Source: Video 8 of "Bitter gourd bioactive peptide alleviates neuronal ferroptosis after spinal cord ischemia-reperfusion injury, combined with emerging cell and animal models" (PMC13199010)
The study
The authors test a bitter gourd bioactive peptide preparation (BGBP, a peptide fraction under 10 kDa) in a rat model of spinal cord ischemia-reperfusion injury and in the mouse microglial cell line BV-2, where cobalt chloride (CoCl2) is used to imitate hypoxia chemically. They examine oxidative stress, ferroptosis, apoptosis and the Nrf2/HO-1 pathway.

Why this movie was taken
It is one of four live-imaging movies, one per group: control (Video 5), CoCl2 (Video 6), control + BGBP (Video 7) and CoCl2 + BGBP (this one, identified from the file number and the supplement list). BV-2 cells were seeded at 5,000 per well in a 96-well plate, grown for 24 h, then treated; doses chosen elsewhere in the paper are 60 µM CoCl2 and 1.6 mg/mL BGBP. Single-panel phase-contrast images from an Incucyte system, no fluorescent marker, one image every 4 h for 24 h. No clock or scale bar is visible in the frames shown; the file has 8 frames, about 7 distinct.

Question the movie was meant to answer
How do the number, coverage and shape of BV-2 cells given both CoCl2 and BGBP change, if at all, over 24 h?

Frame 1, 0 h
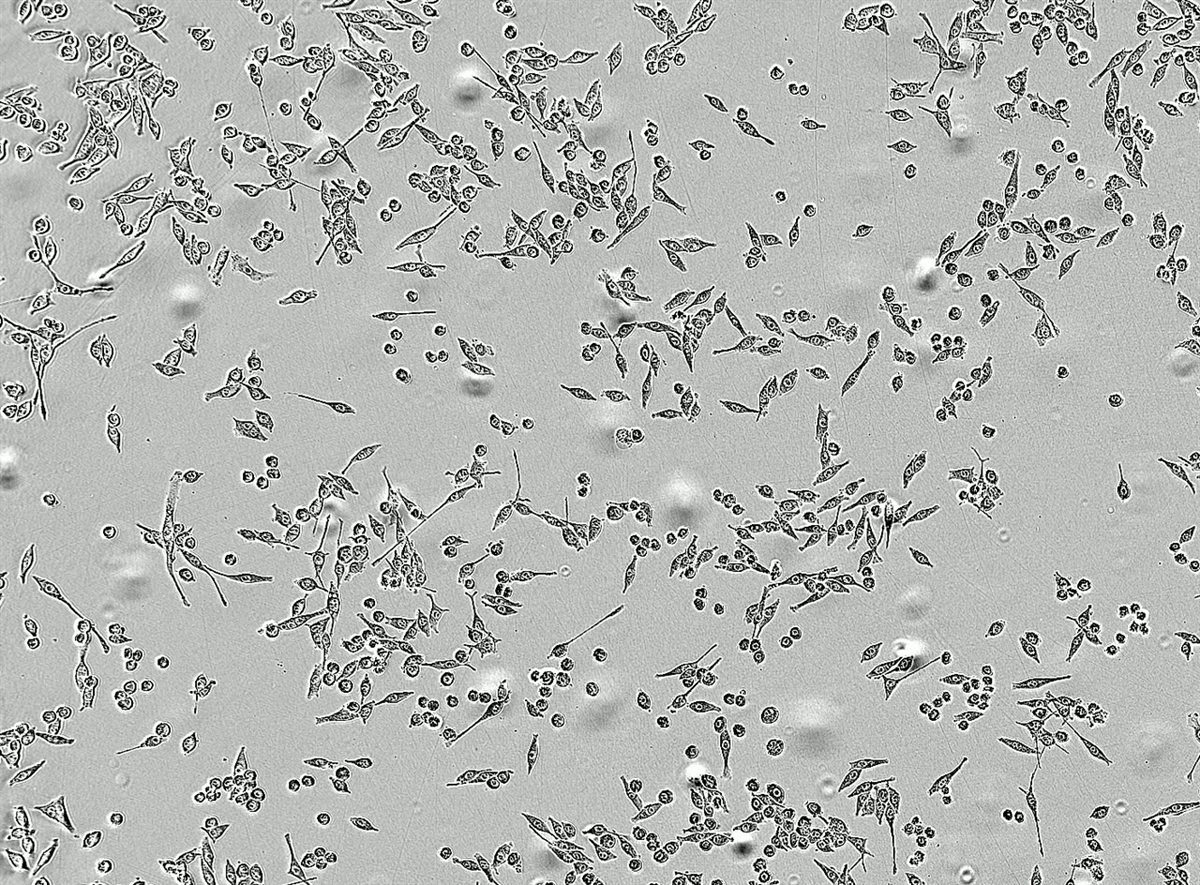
These are BV-2 cells, an immortalised mouse microglial line that divides, crawls and changes shape by remodelling actin and its adhesions to the plastic. Cobalt chloride imitates hypoxia: Co²⁺ blocks the iron-dependent prolyl hydroxylases that normally mark HIF-1α for destruction, so the low-oxygen programme switches on despite available oxygen, and cobalt also raises reactive oxygen species. Cells typically answer oxidative stress by freeing Nrf2 from Keap1, which induces HO-1 and glutathione-related defences; if these fail, lipid peroxidation or caspase activation can kill them. The movie asks whether cells given the peptides along with cobalt keep attaching, spreading and multiplying. Without a marker it can show shape and coverage, but not which pathway acts.

At the start the culture looks viable and well below confluence. Many cells are firmly attached spindles with visible nuclei, some extending a long, thin process, while many others are small and round, singly or in clusters. BV-2 cultures normally mix these forms, so round cells may be loosely attached, preparing to divide or stressed; one image cannot separate these. The cells gather in loose patches, probably through uneven seeding and local division, leaving open space to grow into. A few blurred bodies above the focal plane are probably floating cells. Widespread blebbing or fragmentation is not evident, so this is the baseline for any later loss or growth.

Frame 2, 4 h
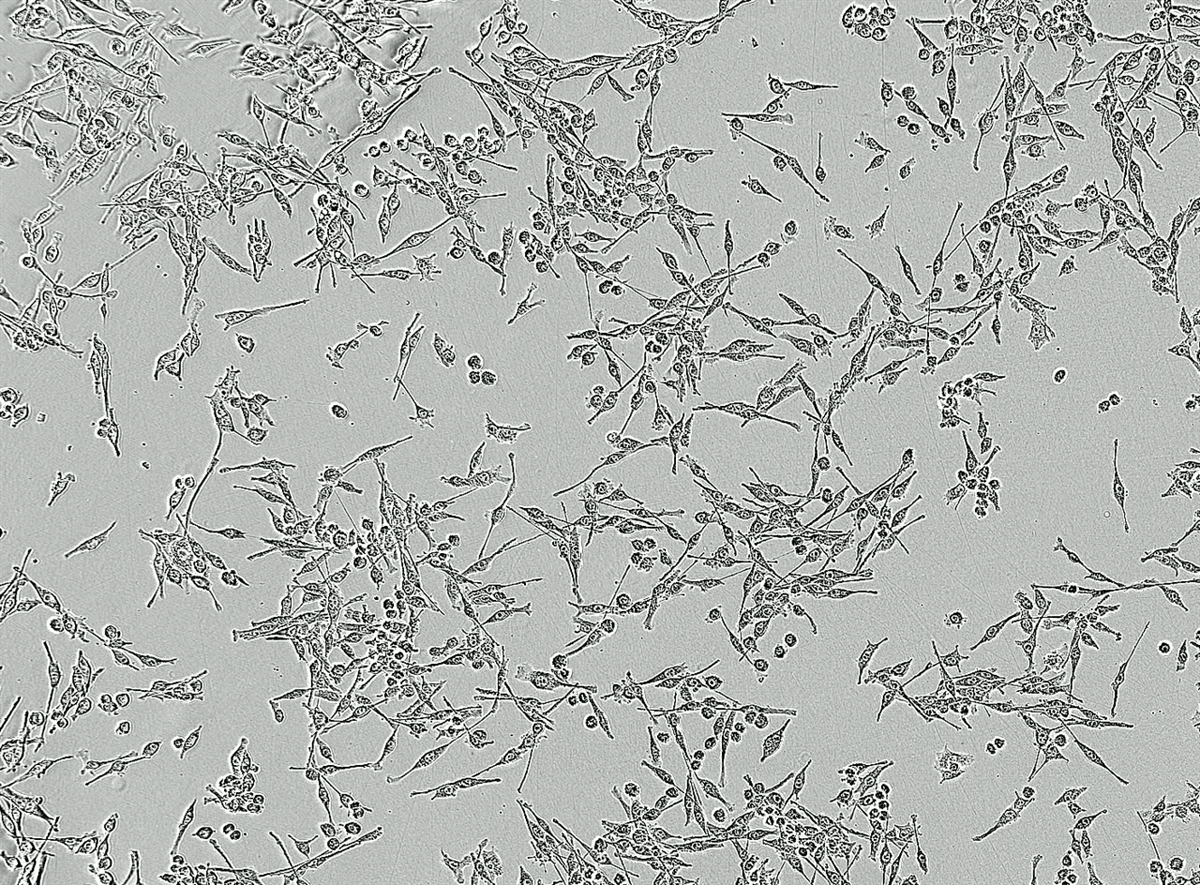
Over these first 4 h the BV-2 cells spread and elongate rather than die back. Many more are now spindles or bipolar cells with long, straight processes, several have ragged, ruffled ends, and a smaller share is round. Such a change within hours probably reflects actin-driven protrusion gripping the plastic through integrins, with microtubules stiffening the longer processes. Cells now cover about 38% of the field instead of 25%, and the loose patches reach one another as open networks. Much of that gain probably comes from spreading and crawling; settling cells and some divisions may add to it, but 4 h is short for a population doubling.

Many of the round cells at 0 h were therefore probably viable and only loosely attached. Most cells cannot be followed across this gap, but a lone cell in the right-hand open ground can: its single short tail has become a long, two-ended spindle. The three companion wells also lose round cells and spread over this interval, so recovery from handling and medium change is a likelier cause than a response peculiar to cobalt plus peptide. Widespread blebbing or detachment is not evident, but early oxidative damage could still be invisible here.

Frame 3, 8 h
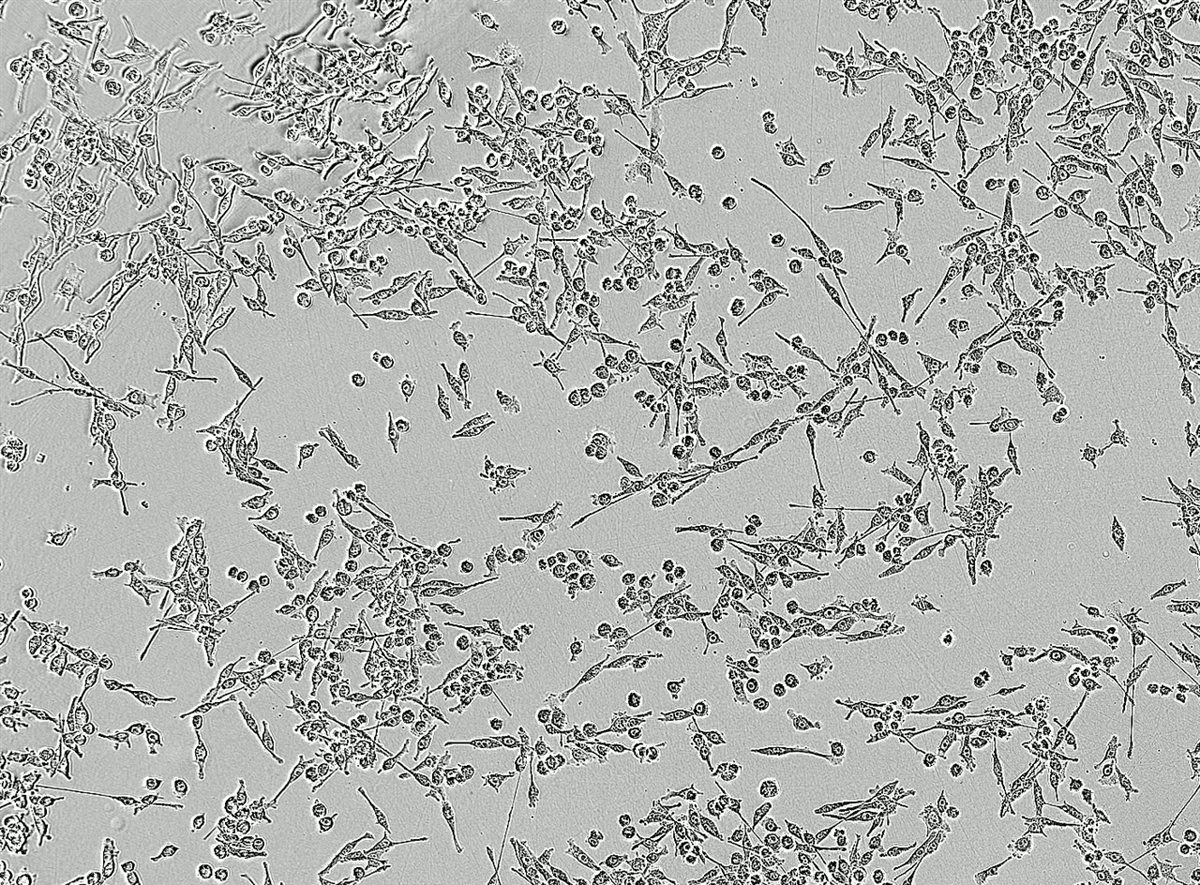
Part of the BV-2 population now gives up the elongated form, and it is probably adding cells as it does so. Round cells are clearly more numerous, roughly half as many again as at 4 h, often in pairs, fours or tight groups beside spindles, and many spindles look shorter. Coverage barely rises, from about 38 to 41%, as expected if cells shrink their footprint while their number grows. Dividing cells loosen their adhesions and round up under cortical actomyosin tension, so the pairs and enlarged round cells are probably divisions and recent daughters. No division is caught, though, and cells moving in or settling could also raise the count.

Rounding from cobalt stress is a weaker rival explanation, because the three companion wells also gain round cells between 4 and 8 h; timing shared across the set points to plating, medium change or handling. Against general collapse, many cells keep long processes, and some have lined up into a chain across formerly open ground, showing that crawling and adhesion still work. The lone spindle in the right-hand gap has drawn in its long processes without rounding. One isolated, shrunken cell with a ragged outline may be dying, but such cells are rare. The spreading at 4 h was therefore partly transient, not a steady shift toward spindles.

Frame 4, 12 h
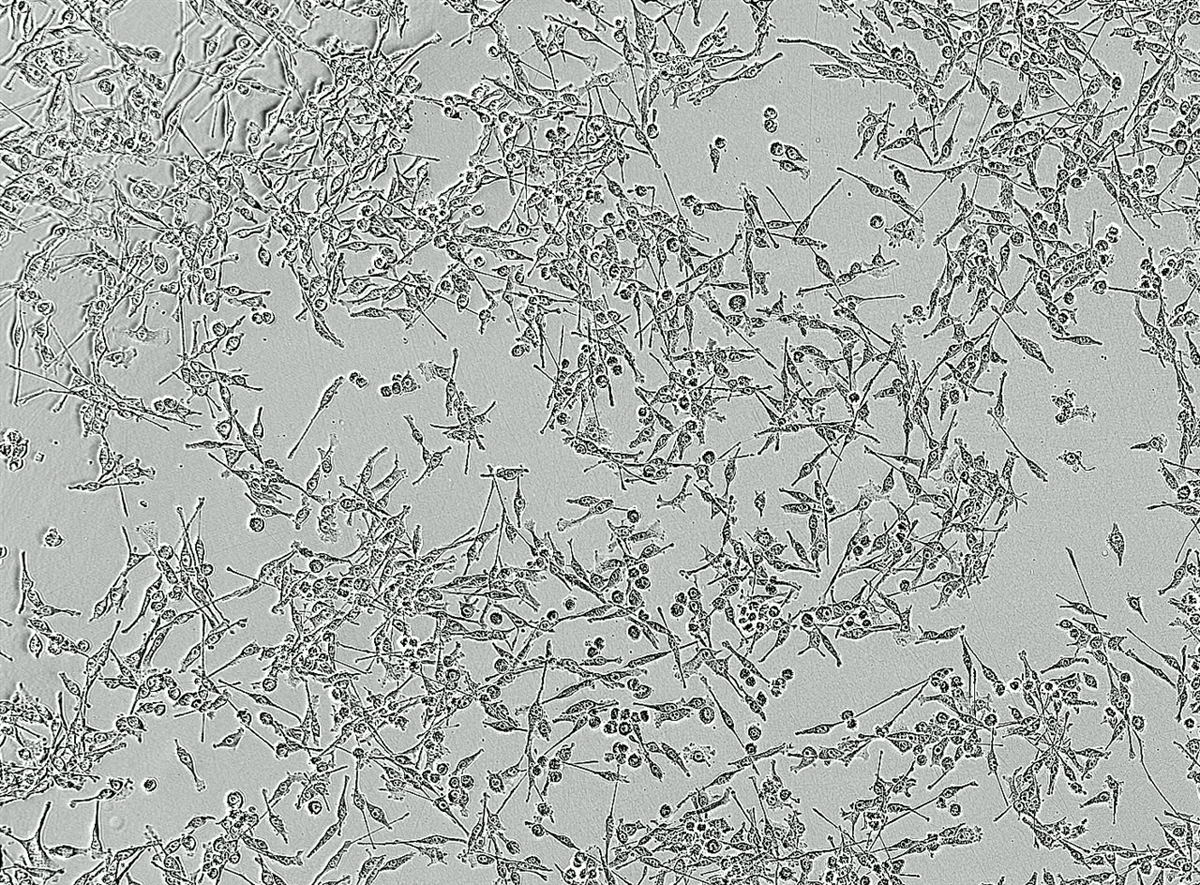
The BV-2 cells have spread again while the population keeps growing. Spindles with long, straight processes now dominate, round cells are back to about their 4 h number in a denser culture, and coverage jumps from about 41 to 54%. This weakens lasting damage as the main explanation for the rounding at 8 h: cells losing adhesion through oxidative injury would more likely stay round or detach. More probably, many were dividing cells or new daughters that have since rebuilt integrin adhesions and extended processes, although individuals in the patches cannot be followed across 4 h. The recovery is not universal: a touching round pair in the upper open ground at 8 h is matched by one in the same place now. Elongation is not proof of health either, since cobalt alone can give BV-2 cells longer processes [PMC11939723].

Several cells carry thin, ragged fans at one end, probably actin-driven lamellipodia pulling them into open ground, and cells now occupy much of the formerly empty centre. Tight groups of small round cells persist and could be daughters or stressed cells. Widespread detachment is not evident, so cobalt has not halted growth here, but this alone cannot credit BGBP.

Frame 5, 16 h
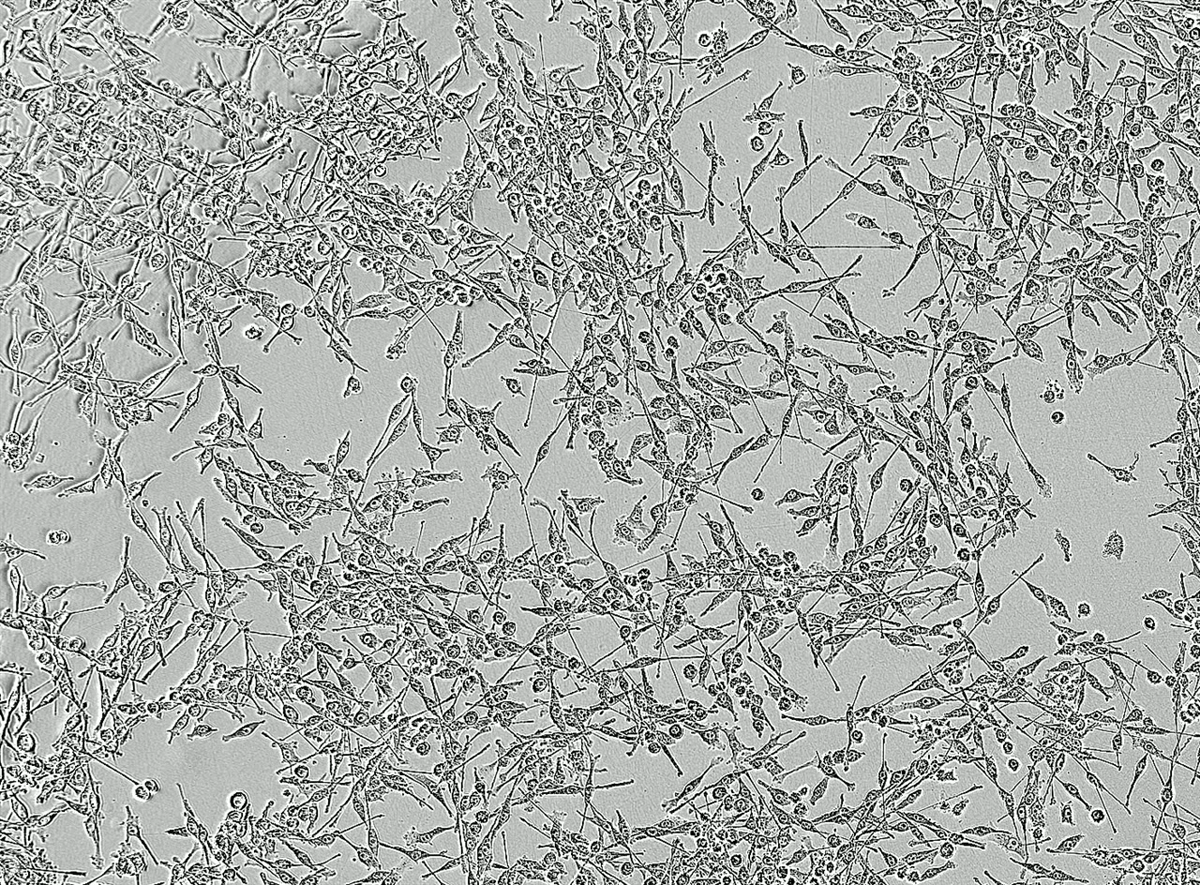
The BV-2 population keeps growing and stays mostly elongated, so its spindles now overlap and their long processes cross neighbouring cells. Open ground between patches has narrowed, notably where spindles have moved into the upper gap. Division probably supplies much of the extra coverage, with crawling and longer processes spreading cells outward; the proportions cannot be separated at 4 h intervals.

The tight groups of small round cells prominent at 12 h are fewer in the central area, while spindles there are denser. This fits daughters reattaching and elongating, though some could have moved or floated away. Scattered large, smooth round cells are probably entering mitosis, and no second broad rounding like that at 8 h appears, so divisions may be less synchronous.

A few isolated cells look ragged or granular and may be stressed, but general detachment is not evident. Sustained growth shows that these cells tolerate the combined treatment so far, without revealing whether Nrf2/HO-1 is responsible.

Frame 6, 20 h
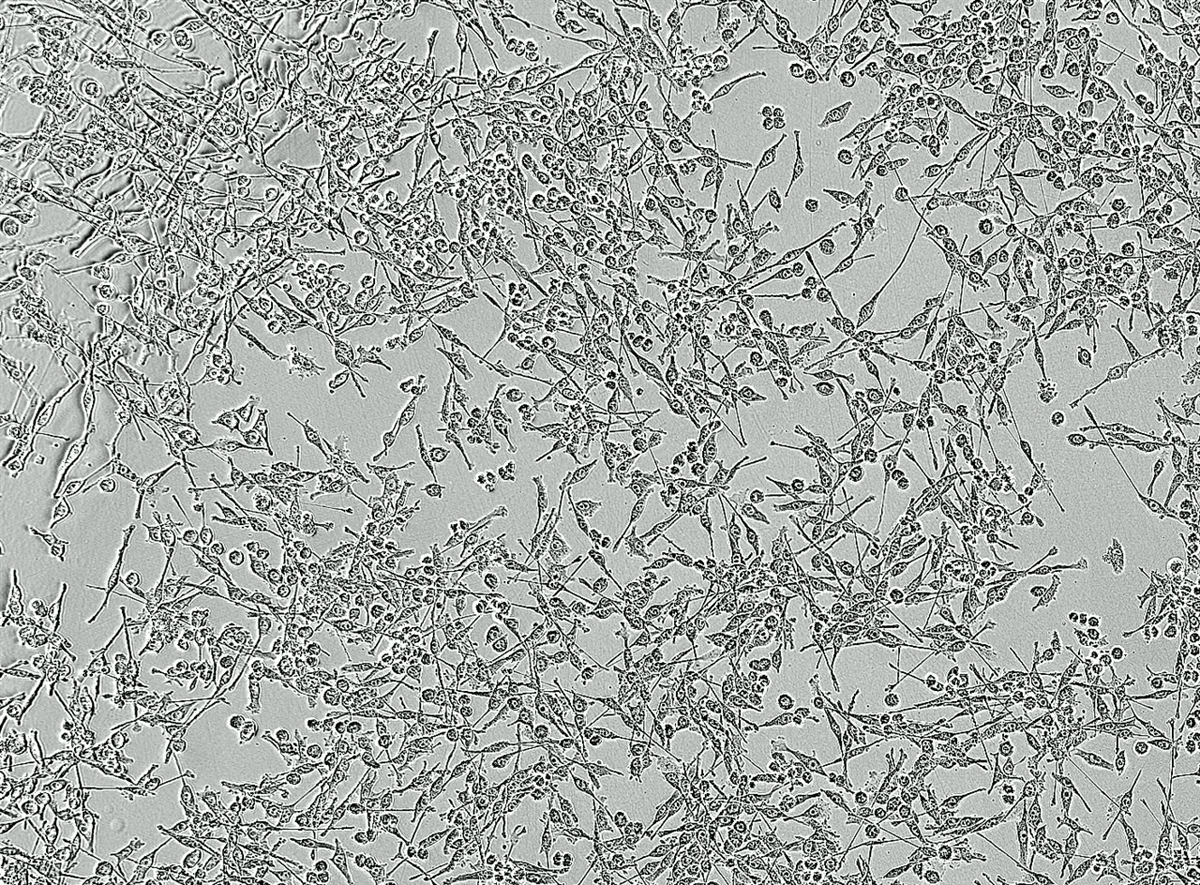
The BV-2 population is still growing, with coverage up from about 63 to 66%, but some of it has rounded up again. Round cells are more numerous in several patches, many as touching pairs or compact fours, and some spindles between them look shorter than at 16 h; the rise is smaller and patchier than at 8 h. A tight four now sits in the upper open ground where a touching round pair sat at 8 and 12 h. That fits two neighbours each dividing, though the pair was disturbed at 16 h and cells could have crawled together. This rounding probably marks more mitoses and recent daughters. It hints that divisions are still partly grouped in time, but the three companion wells show no such clear rise at 20 h, so this second wave may be local or chance.

Delayed cobalt damage, or crowding that limits adhesion, could also round cells. Against widespread death, most round cells have intact outlines, many spindles keep long processes, and cells are entering the remaining gaps. The isolated cell in the right-hand gap, a smooth spindle until 12 h and ragged since 16 h, has stayed in place and has not shrunk. Its lost taper and granular, frayed edge could be broad lamellipodia or injury. Whether the round cells respread will help separate division from late toxicity.

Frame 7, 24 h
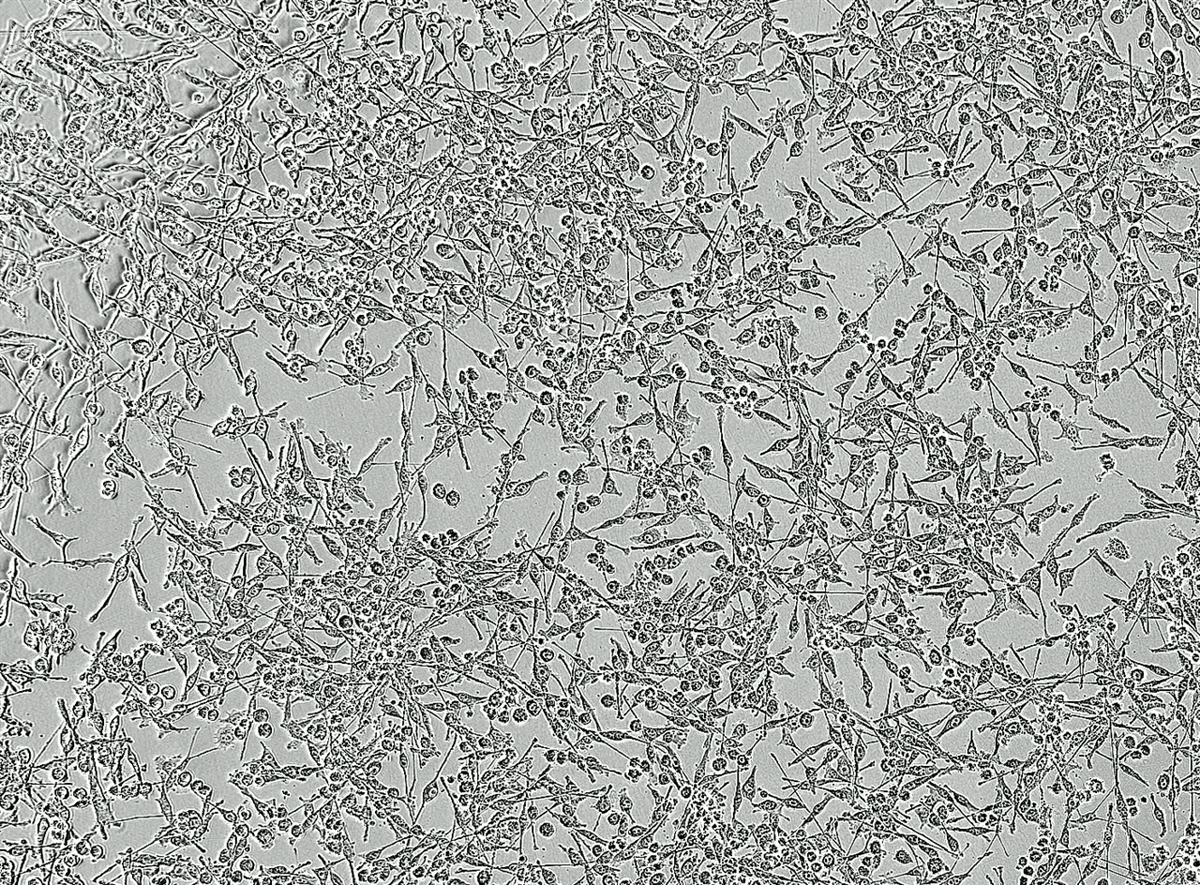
The BV-2 population keeps growing to the end, and some of the cells rounded at 20 h have probably respread. The upper open ground that held the tight four is now crossed by spindles, and elongated cells have pushed into the right-hand gap, so crawling and adhesion still work. This favours division over late toxicity for much of the 20 h rounding, but less cleanly than at 12 h: many round pairs and clusters remain, perhaps newer daughters, crowded cells or stressed ones. A few cells have flattened into thin, ragged sheets, which could be broad lamellipodia or early damage.

The isolated ragged cell in the right-hand gap is now rounder and granular but still attached and unfragmented, so whether it is injured stays open. It has held almost the same place since 0 h without visibly dividing, while neighbours multiplied around it.

Over 24 h, coverage rises from about 25 to 73% and number clearly rises, without mass detachment. The culture grows in cobalt plus BGBP, but all three companion wells also gain coverage 2.6- to 3.1-fold against 2.9-fold here. Growth alone therefore cannot credit the peptides, and Nrf2/HO-1 needs molecular assays.

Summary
BV-2 microglia multiply while cycling between a spread form, held by integrin adhesions and actin-driven protrusions, and a rounded form taken up during division, weak attachment or stress. Cobalt is known to stabilise HIF-1α and raise reactive oxygen; Nrf2/HO-1 defences can oppose that damage, but neither pathway is visible here.

At 0 h, spindles and round cells share loose patches with much open ground. By 4 h the cells have spread into open networks. At 8 h round pairs and clusters are more numerous and many spindles shorter, while coverage barely rises; by 12 h long spindles dominate again in a denser culture, so much of that rounding was probably division. Growth continues at 16 h, with processes crossing neighbours. Rounding rises again at 20 h, more weakly and patchily, and by 24 h part of it has reversed while spindles have entered the remaining gaps. Mass detachment never appears. Division probably drives the rise in number, with crawling and spreading adding to coverage.

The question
The movie answers the descriptive question clearly for coverage and partly for number and shape. Coverage rises at every step, about 25, 38, 41, 54, 63, 66 and 73% from 0 to 24 h, a 2.9-fold gain. The population has probably more than doubled, but crowded cells could not be counted reliably. Shape changes without a steady trend: more elongated at 4, 12 and 16 h, clearly rounder at 8 h, mildly so at 20 h, mixed at 24 h.

The movie does not show that BGBP protects these cells. The three companion wells also grow, by 2.6- to 3.1-fold from starting coverages of 18 to 24%, and none collapses. One of them should be cobalt alone, so survival here is not special. In other work 50 µM cobalt roughly halved BV-2 viability at 24 h, after dilution in serum-free medium [PMC11939723]; that assay reports metabolism, which coverage does not. The supplied file numbers do not match the supplement's list (two rat clips are files 4 and 5), so this well's treatment is probable, not certain. Protection needs confirmed labels, matched starting densities, replicate wells and death or pathway markers.

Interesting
First, the rounding at 8 h also appears in all three companion wells, most weakly in one, so it probably reflects plating, medium change or handling, perhaps partly synchronised division, rather than the combined treatment. Confidence is moderate that it is shared, low on the cause. The weaker 20 h rise is not clearly seen in the companions and may be chance. Imaging every 10 min with a FUCCI cell-cycle reporter would tell.

Second, compact pairs and fours recur. In the upper gap a touching pair at 8 and 12 h is followed by a tight four at the same place at 20 h, so sisters may divide again before dispersing and set local crowding. Confidence is moderate that many are sisters, low on this lineage because 16 h is ambiguous. Lineage tracking from sparse nuclear labelling would test it.

Third, one cell stays almost fixed in the right-hand gap for all 24 h without visibly dividing while neighbours multiply. It is tailed at 0 h, a long two-ended spindle at 4 h, a shorter spindle at 8 and 12 h, and ragged from 16 h. It could be arrested, changing state or slowly injured; confidence in its identity and persistence is fairly high, in its state low. A membrane-impermeant DNA dye, a caspase-3/7 reporter and a lipid-peroxidation probe would separate these.

